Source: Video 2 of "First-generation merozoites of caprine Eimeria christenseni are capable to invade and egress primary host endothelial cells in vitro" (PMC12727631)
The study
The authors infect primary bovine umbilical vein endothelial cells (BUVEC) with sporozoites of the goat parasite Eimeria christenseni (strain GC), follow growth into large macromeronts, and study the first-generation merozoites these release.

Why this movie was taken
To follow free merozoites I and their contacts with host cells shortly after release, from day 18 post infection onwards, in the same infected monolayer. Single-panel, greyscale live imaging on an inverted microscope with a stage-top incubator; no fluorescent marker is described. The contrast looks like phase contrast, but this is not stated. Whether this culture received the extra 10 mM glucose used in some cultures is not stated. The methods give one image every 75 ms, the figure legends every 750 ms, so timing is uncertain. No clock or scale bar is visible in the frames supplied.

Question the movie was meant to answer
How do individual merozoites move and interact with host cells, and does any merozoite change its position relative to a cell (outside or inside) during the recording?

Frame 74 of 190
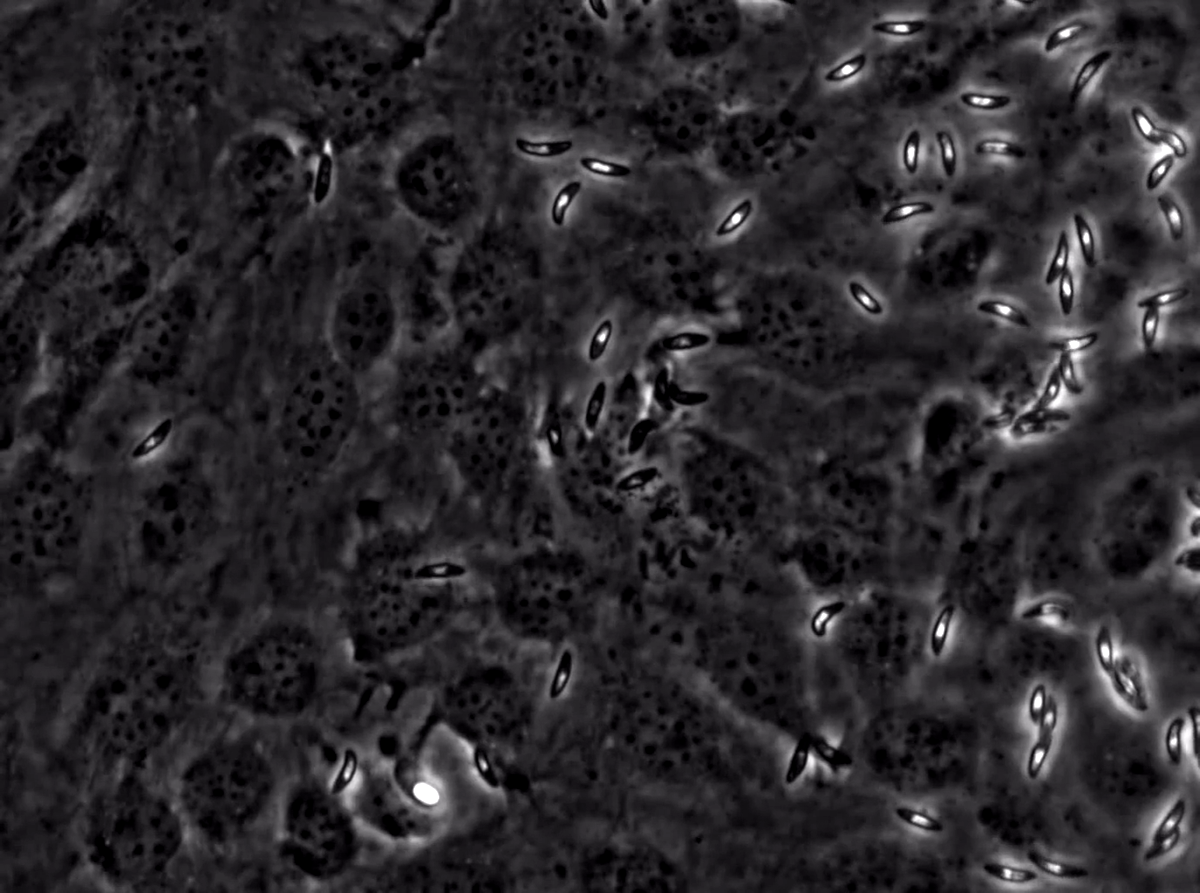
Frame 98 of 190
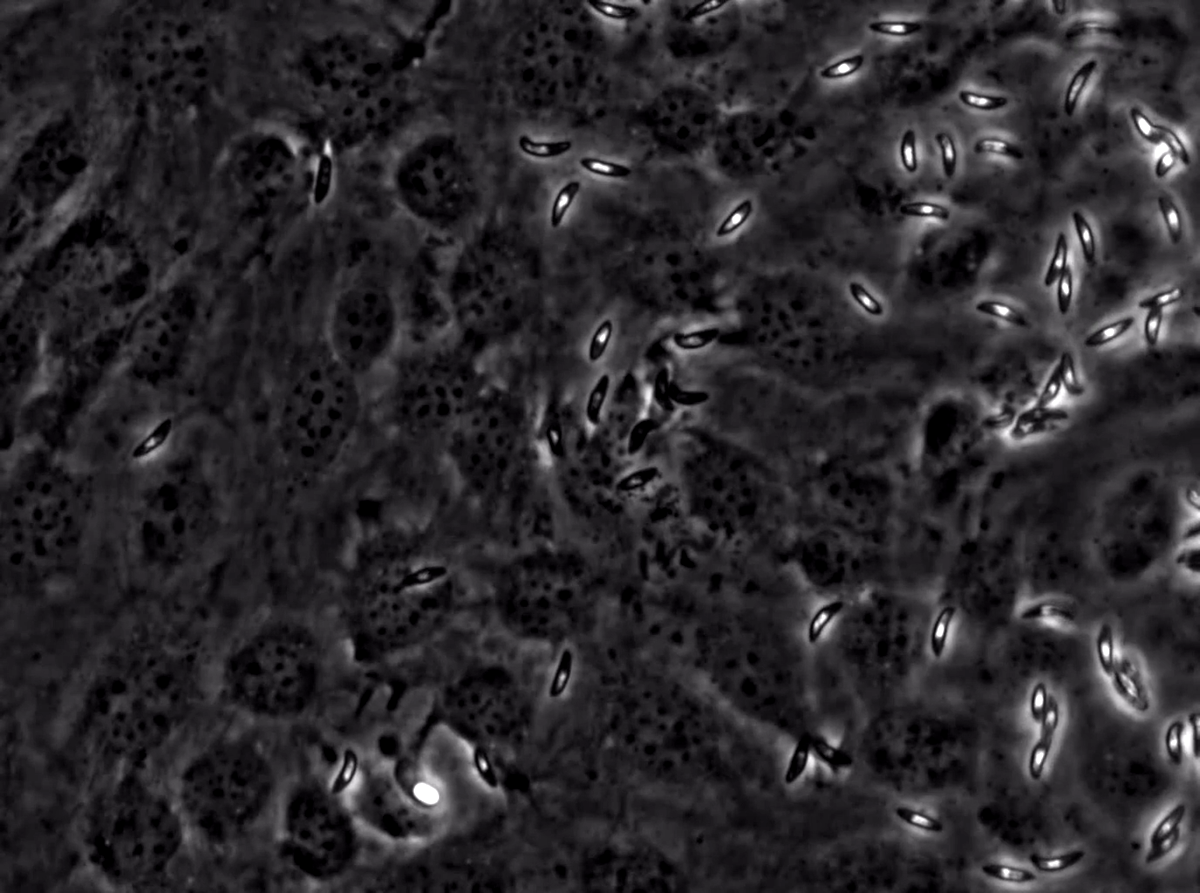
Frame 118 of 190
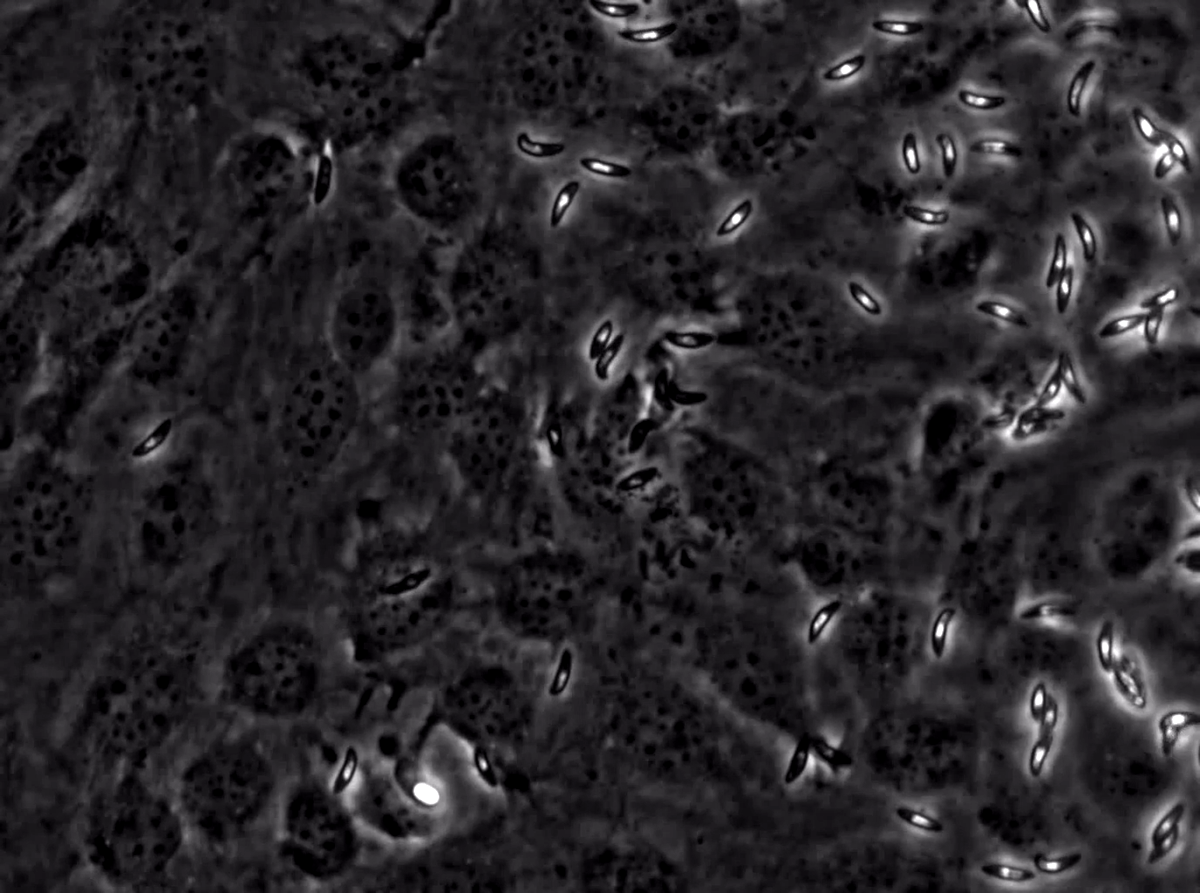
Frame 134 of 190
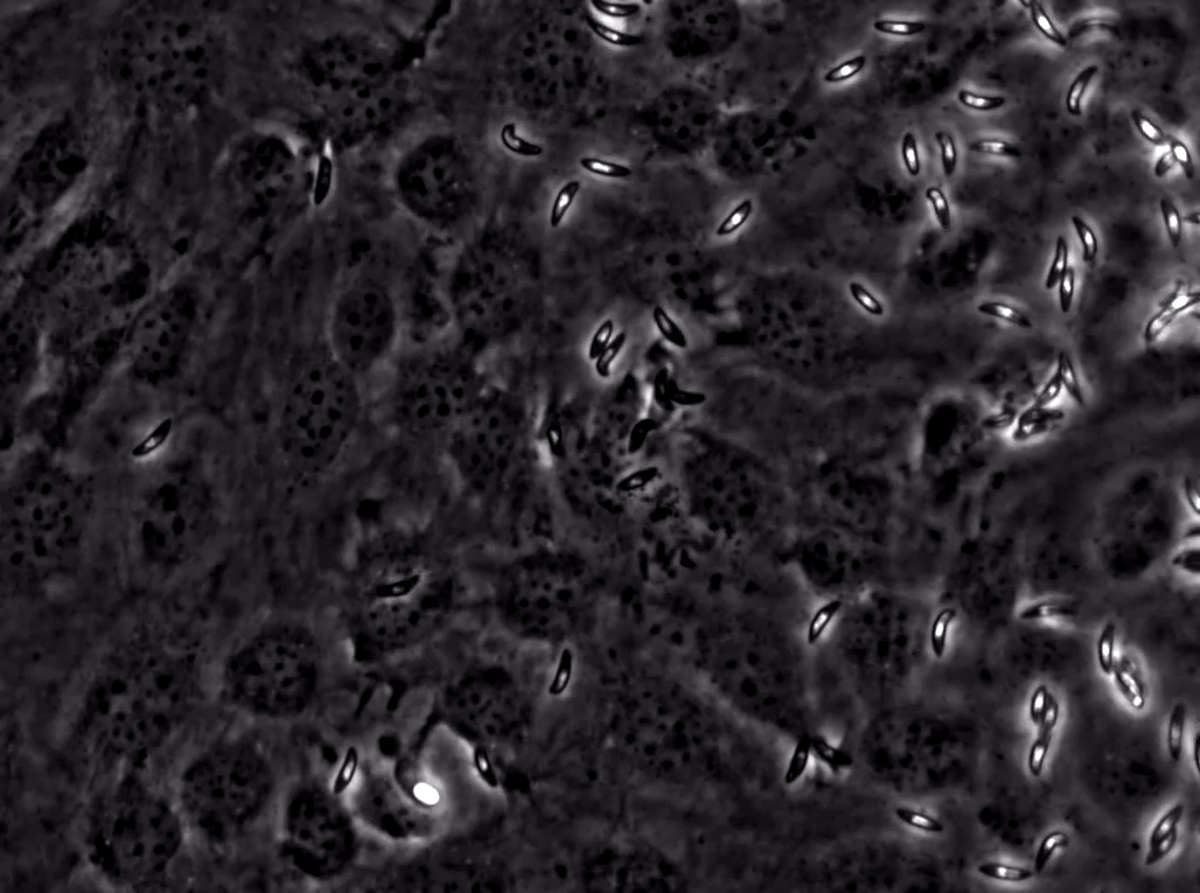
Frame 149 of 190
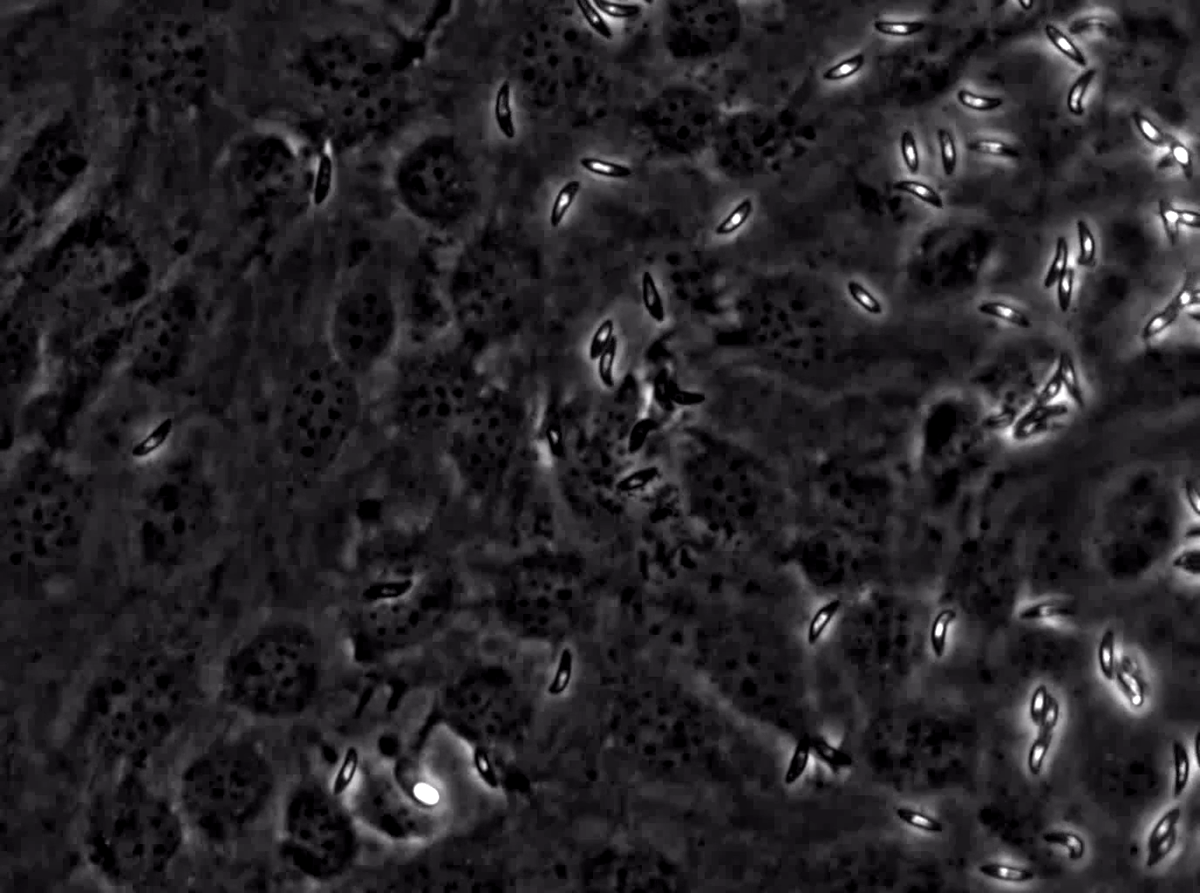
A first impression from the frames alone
A merozoite slides out of the dark group and leaves a persistent light slot: best exit candidate. Seen: a light wedge opens behind this zoite. It then slides lengthwise by most of a body length in a short burst (about 106-118), brightens, and leaves a light streak that outlasts its departure. Zoites that glide away on the surface leave no comparable streak. Established: motile apicomplexan zoites can leave host cells. Inference: an emptied narrow space suggests it came from inside or beneath a cell. The recording was made to look for such a change of position. A thin part of the host cell or phase optics could also give the light streak.

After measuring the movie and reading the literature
Parasite slides out, leaves bright footprint, backs up
One goat-parasite merozoite darts out of a narrow site beside a host nucleus and leaves a lasting bright mark like the one the authors link to leaving a cell, then backs up to that site; whether it had been inside the cell was not tested.

The test that would settle this, a membrane label or a z-stack, cannot be run on the files. What follows is one event in one zoite.

Merozoites of Eimeria glide on the host monolayer. The source paper adds that those of E. christenseni can enter an endothelial cell, rest, and leave without killing it. The question was whether one zoite beside the dark central group does so here.

The movement is real. The zoite creeps for about 100 frames while a light wedge opens behind it, measurable by frame 60 and so earlier than the first reader said. Between frames 107 and 117 it slides about 0.8 body length, and a body-shaped light streak stays behind. The field is stable to 0.3 px.

The streak differs from the surface gliders measured: seven sites from three zoites, where contrast changed by -5 to +10 grey levels, against a target value of 48. One of the three had sat in the same group for over 100 frames and left no body-shaped streak. The closest match is the authors' own egress, which goes from 19 to 75 and is marked in Figure 4 as a white footprint. That event is in file Video_1, while this movie holds the Figure 3 invasion, so file and caption numbers are swapped. The target streak fades and is absent from that place in the later recording.

Several measurements go the other way. The zoite has a light rim from frame 1. A coarser mask measure overlaps with gliders. One other vacated site reads 21-33, although no streak is visible there. In Video_1 a wedge as bright as 77 opens when a zoite swings away from another in a cluster, where no exit was established. A light wedge is therefore not evidence of exit by itself; a lasting body-shaped streak is better evidence, resting on one published example.

I put exit from within or from under a cell edge at about 55%, and a wedged zoite outside the cell at about a third.

The first reader also missed the return. From about frame 148 to 170 the zoite moves backward and stops with its tail near the outer end of the slot. Departure was incomplete in this movie. Backward gliding, recoil or attempted re-entry are all untested.

By eye, Figure 4 panels match Video_1 at nine to ten frames per panel, which fits 75 ms frames; the burst then lasted under a second. This is an inference.

Egress with a footprint is already the source paper's headline. This adds one undescribed candidate, with a return not found in the searches made.

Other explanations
1. Outside throughout, wedged under or between cell margins or neighbours, leaving a bright groove; about 33%. For: rim from the start, crowded edge site, weaker mark than the authors' egress, and the bright wedge at (829,731) in Video_1. Against: the long-stay neighbour in the same group left no such streak, but it was not demonstrably wedged.
2. Phase halo or fixed bright cell texture uncovered; about 10%. For: fixed bright gaps close by (about x545,y455 and x645,y400). Against: fades with time, absent in the later movie.
3. Drift, focus or compression; about 2%. Against: drift at most 0.3 px and neighbours unchanged.
Return leg: backward gliding or relaxation without re-entry, elastic pull by a tether, or attempted re-entry. The movie cannot separate these; the tail stops near the outer end of the slot, so re-entry is not shown.

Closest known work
Nearest: PMC12727631 (opened), the source paper: same parasite, field and type of event, with the footprint named as following egress. Left as new: one further candidate, and its backward return.
PMC2963283 (opened; abstract only): Plasmodium berghei sporozoites cross hepatocytes wrapped in host membrane and a few drag membrane as they leave; same idea of exit after passage, different parasite and stage, no footprint or reversal mentioned.
PMC8247013 (opened; keyword passages): review of sporozoite cell traversal including transient vacuoles; not Eimeria merozoites.
PMC6728024 (search abstract only, not opened): traversal as entry, passage and exit without lysis.
PMC3323635 (search abstract only, not opened): Babesia bovis merozoite gliding by time-lapse.
E. bovis sporozoite egress is known here only as cited by the source paper.

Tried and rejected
- Automated search for vacated sites: many hits were arriving or still-present zoites; rejected.
- Stricter detectors returned no sites; uninformative.
- Mask comparison: masks merged with nuclei or covered half a body. Values overlap and count against a clean separation: partial-mask glider sites 14-34, target 25-34, authors' egress 70-74. Whole-body masks of one glider gave 9 and -7.
- Tracking core brightness: segmentation broke after frame 97. 'Brightens' rests on the eye and on the front rim rising from about 80 to 106, partly the neighbour's halo.
- Wider tube screen: recovers the target (38.6 then 29.9) and the authors' event (88.9, 83.5). Many hits were not zoites that had stayed and left. Of the five other high-scoring or doubtful Video_1 hits viewed plus (558,557), only (558,557) was a genuinely vacated site; at the rest the zoite was present or had moved in. The printed list was cut off, so this is not a full census.

